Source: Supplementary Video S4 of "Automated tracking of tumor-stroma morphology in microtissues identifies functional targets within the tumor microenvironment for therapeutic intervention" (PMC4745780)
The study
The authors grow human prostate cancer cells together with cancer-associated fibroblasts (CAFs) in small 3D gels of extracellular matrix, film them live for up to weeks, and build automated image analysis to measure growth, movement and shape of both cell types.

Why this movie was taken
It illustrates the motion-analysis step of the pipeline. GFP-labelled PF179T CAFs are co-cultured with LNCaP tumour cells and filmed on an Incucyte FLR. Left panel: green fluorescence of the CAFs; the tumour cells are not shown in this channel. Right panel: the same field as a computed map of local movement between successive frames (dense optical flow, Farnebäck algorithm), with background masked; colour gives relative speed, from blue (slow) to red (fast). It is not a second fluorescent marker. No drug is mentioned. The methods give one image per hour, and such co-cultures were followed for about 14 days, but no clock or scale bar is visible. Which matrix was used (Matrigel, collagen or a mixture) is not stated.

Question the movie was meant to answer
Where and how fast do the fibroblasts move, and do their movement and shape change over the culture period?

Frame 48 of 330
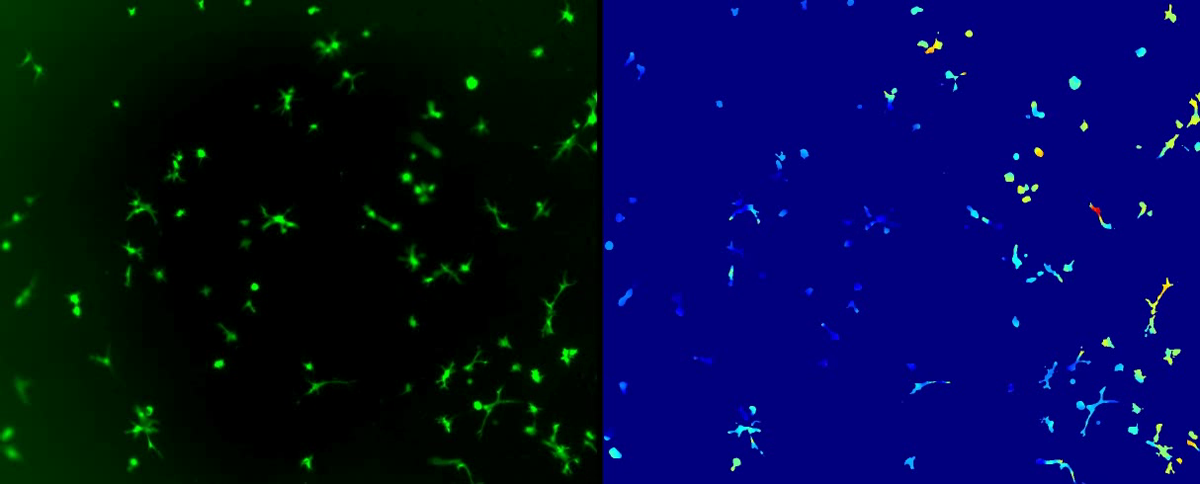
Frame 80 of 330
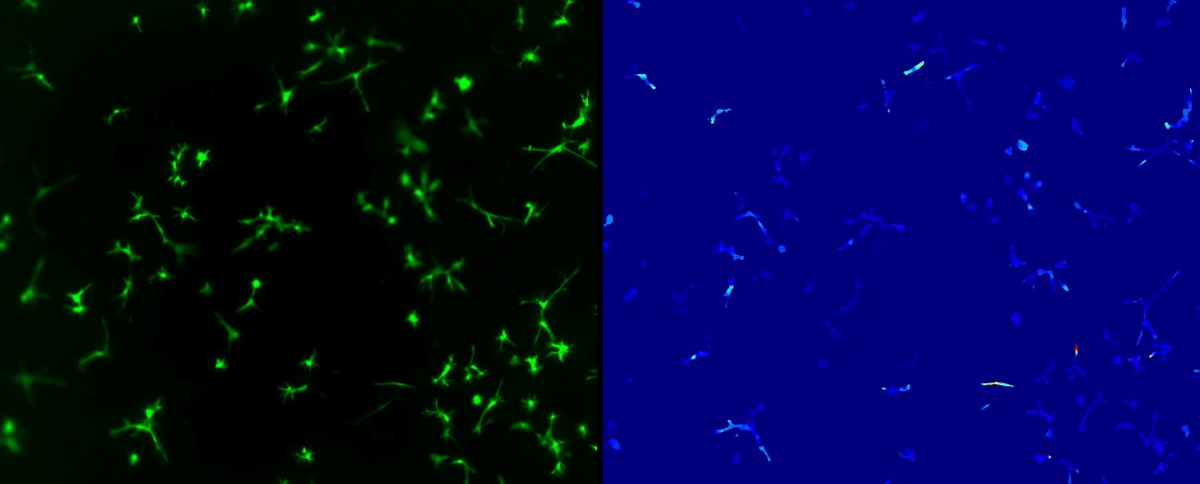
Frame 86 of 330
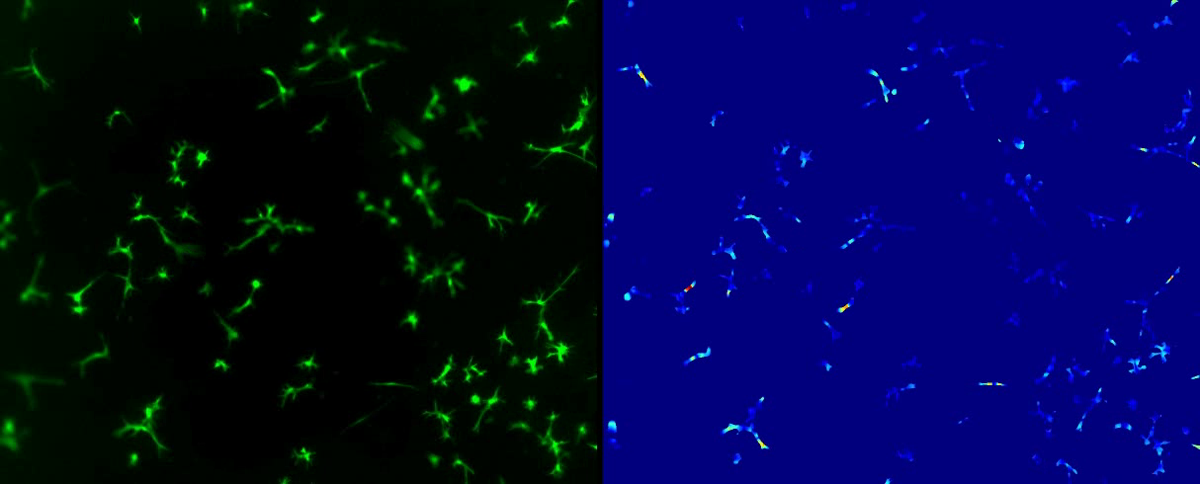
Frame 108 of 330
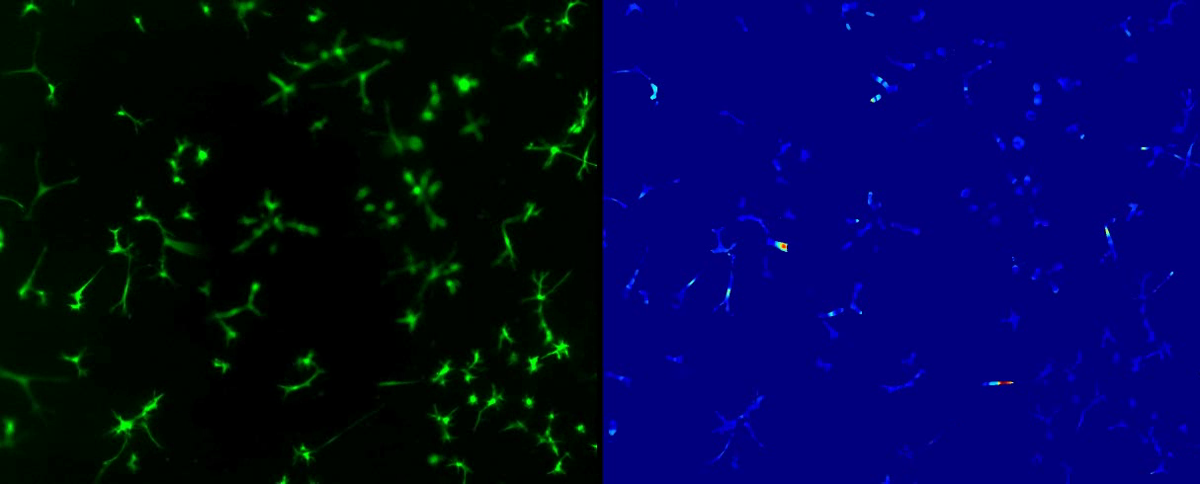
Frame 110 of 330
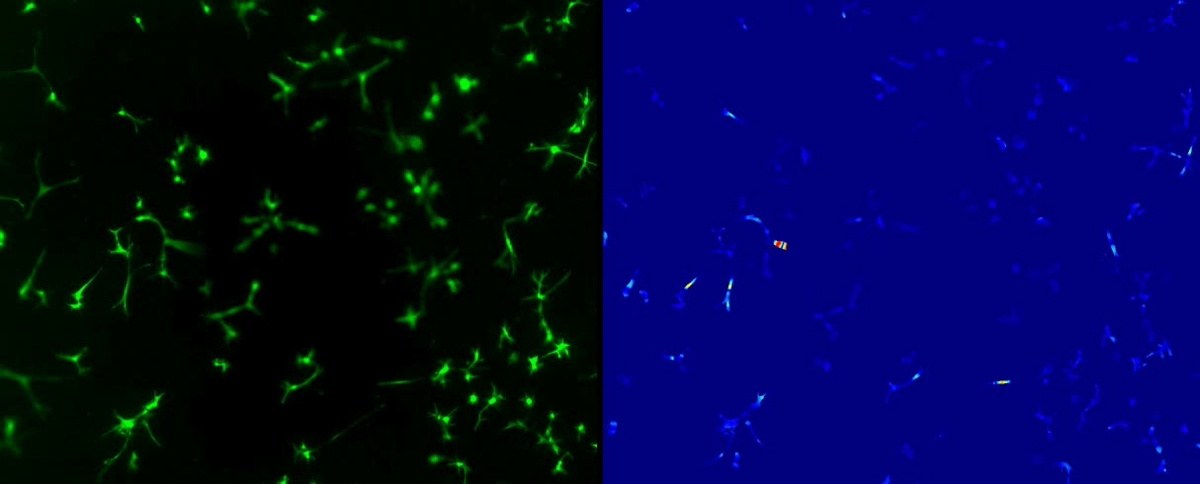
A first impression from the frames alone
Stepwise gel convergence moves the densest fibroblast region toward the sparse centre. Seen: the motion map lights up across right-hand or lower-right cells at 48, 116 and 286, each with a background jump, and the notes record inward shifts, larger on the right at 48 and 286, with no return after 286. The direction matters: if the dense right-hand cells were only contracting the gel locally, nearby gel should move toward them, yet they are carried toward the sparse centre. Inference: the gel may be releasing from the well wall or floor on one side during handling, perhaps under tension the fibroblasts have stored. Comparable jumps at 18, 161 and 212 bring little or no such step, so handling alone is insufficient. Other causes are osmotic change and fluid shear.

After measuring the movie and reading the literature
Fibroblast gel tightens in jumps after likely handling
In one two-week culture of fibroblasts and prostate cancer cells, the gel slowly draws together and also jumps inward at four of six sudden background brightenings (probably medium changes), the last jump being the largest and not reversing; the cause is untested and three other wells show at most one similar jump.

Fibroblasts in a soft gel pull on it and carry neighbouring tumour cells along. The question was whether this culture tightens in jumps, and whether the jumps mean the gel is releasing from its well.

The decisive tests cannot be run here: no fibroblast-free, myosin-inhibited or sham-handled gel is supplied, and the rim is out of view. Replication is poor. Background jumps carry a convergence step in 1 of 4 cases in the DMSO well, 0 of 4 with FAK inhibitor and 0 of 6 in collagen, the tracking in these wells being noisy. What follows concerns one well.

There, four of six background jumps (48, 116, 212, 286) carry convergence beyond that of nearly all event-free windows; 161 does not on this test and 18 cannot be told from fast early convergence. The jumps in brightness are probably the medium changes scheduled every third to fourth day, though nothing labels them. At 286 the gel shortens 1.4% across and 0.7% down in one frame, goes on for hours, and is 3.3% by 1.9% shorter at frame 300.

This is not an imaging fault. Video S2 is the same well with phase contrast; its unstabilised panel gives the same strain from phase-contrast features. Similar field shifts at other times do nothing, and focus holds at 286.

Two parts of the first reading fail. Convergence is mainly gradual: the six event frames supply under 3 points of more than 20%. And the authors removed translation, so absolute direction is unknown; strain at 286 is greatest in the dense right side itself, which fits local contraction as well as release beyond it.

Cause remains open. The first hours show a similar inward field with the same decay time while fibroblasts are round, and a Matrigel well with round fibroblasts also converges early, so a spread network is not needed for part of it. Slip or yielding of a tensed gel at feeding is my best account, about 40%; passive response 30%, fresh serum 20%. One whole-well co-culture image in Supplementary Fig. S1D shows fibroblast arcs across a gap at one side of the rim, which suggests detachment can happen, but it is another well and the caption is silent.

Fast-then-slow recoil of released fibroblast matrices is known (PMC6650198). What is left as new is modest: unplanned steps at probable feeds. The paper mentions contraction only when fibroblasts are too many; its motion measure, after translation-only alignment, must include this gel strain. The practical lesson is to separate gel strain from cell movement.

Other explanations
1) Passive gel response (cooling and rewarming, osmotic change, fluid shear on the soft 25% top layer), about 30%. For: frames 2-6 with round cells have the same decay constant; the Matrigel well with round CAFs converges about 10% early. Against: one-sided, irreversible strain at 286; unequal response to similar handling. 
2) Fresh serum or pH briefly stimulating CAF contraction, about 20%. For: 1-2 h decay; strongest compression in the CAF-rich side at 48, 116, 286; medium was added before frame 1; serum raises gel contraction (PMC1318462, abstract). Against: no excess in the collagen well with well-spread CAFs (noisy); large variation between feeds; local density against step strain inconsistent (r -0.87 at 18, -0.59, -0.45, -0.27, +0.35, -0.50; 8 overlapping boxes). 
3) Optical, focus, stage or registration artefact, <5% for 286: phase, raw panel, focus and asymmetric strain exclude it. 
4) Missed scans: could add a few frames of baseline (about -0.35x10^-3 per frame before 286), not -20x10^-3. Remaining few percent: other causes.

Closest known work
Nearest: PMC6650198 (opened). Anchored fibroblast-collagen matrices released with a fluid flush recoil within 10 min then shrink slowly, more with days in culture; cell-free gels do not compact. Same: quick then slow, late is largest. Differs: deliberate release, whole-gel area, collagen only, no tumour cells. Left as new: unplanned steps at probable feeds in a CAF-tumour time-lapse, with strain map, in one well. PMC2764386 (opened): force rises in the first 6 h as fibroblasts spread, relevant to early convergence. PMC6478854 (opened): fibroblasts deform collagen beyond 1 mm within hours. PMC6702460 (opened): microscale contraction assay. PMC6498124, PMC1318462 (abstract only): matrix-stored tension; serum-stimulated contraction. None reports handling-linked steps in the passages I read.

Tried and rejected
Rigid stage shift, rotation, focus, magnification. GFP-only or segmentation effect. CAF density as predictor of step strain (inconsistent). Interval since last event (n=5, not significant). Replication: 1/4, 0/4, 0/6 events. My own earlier use of the collagen phase texture as a clean negative is withdrawn: it may be the well floor. First raw-shift script failed, redone. Not testable: rim, beads, CAF-free wells; S1C not opened.

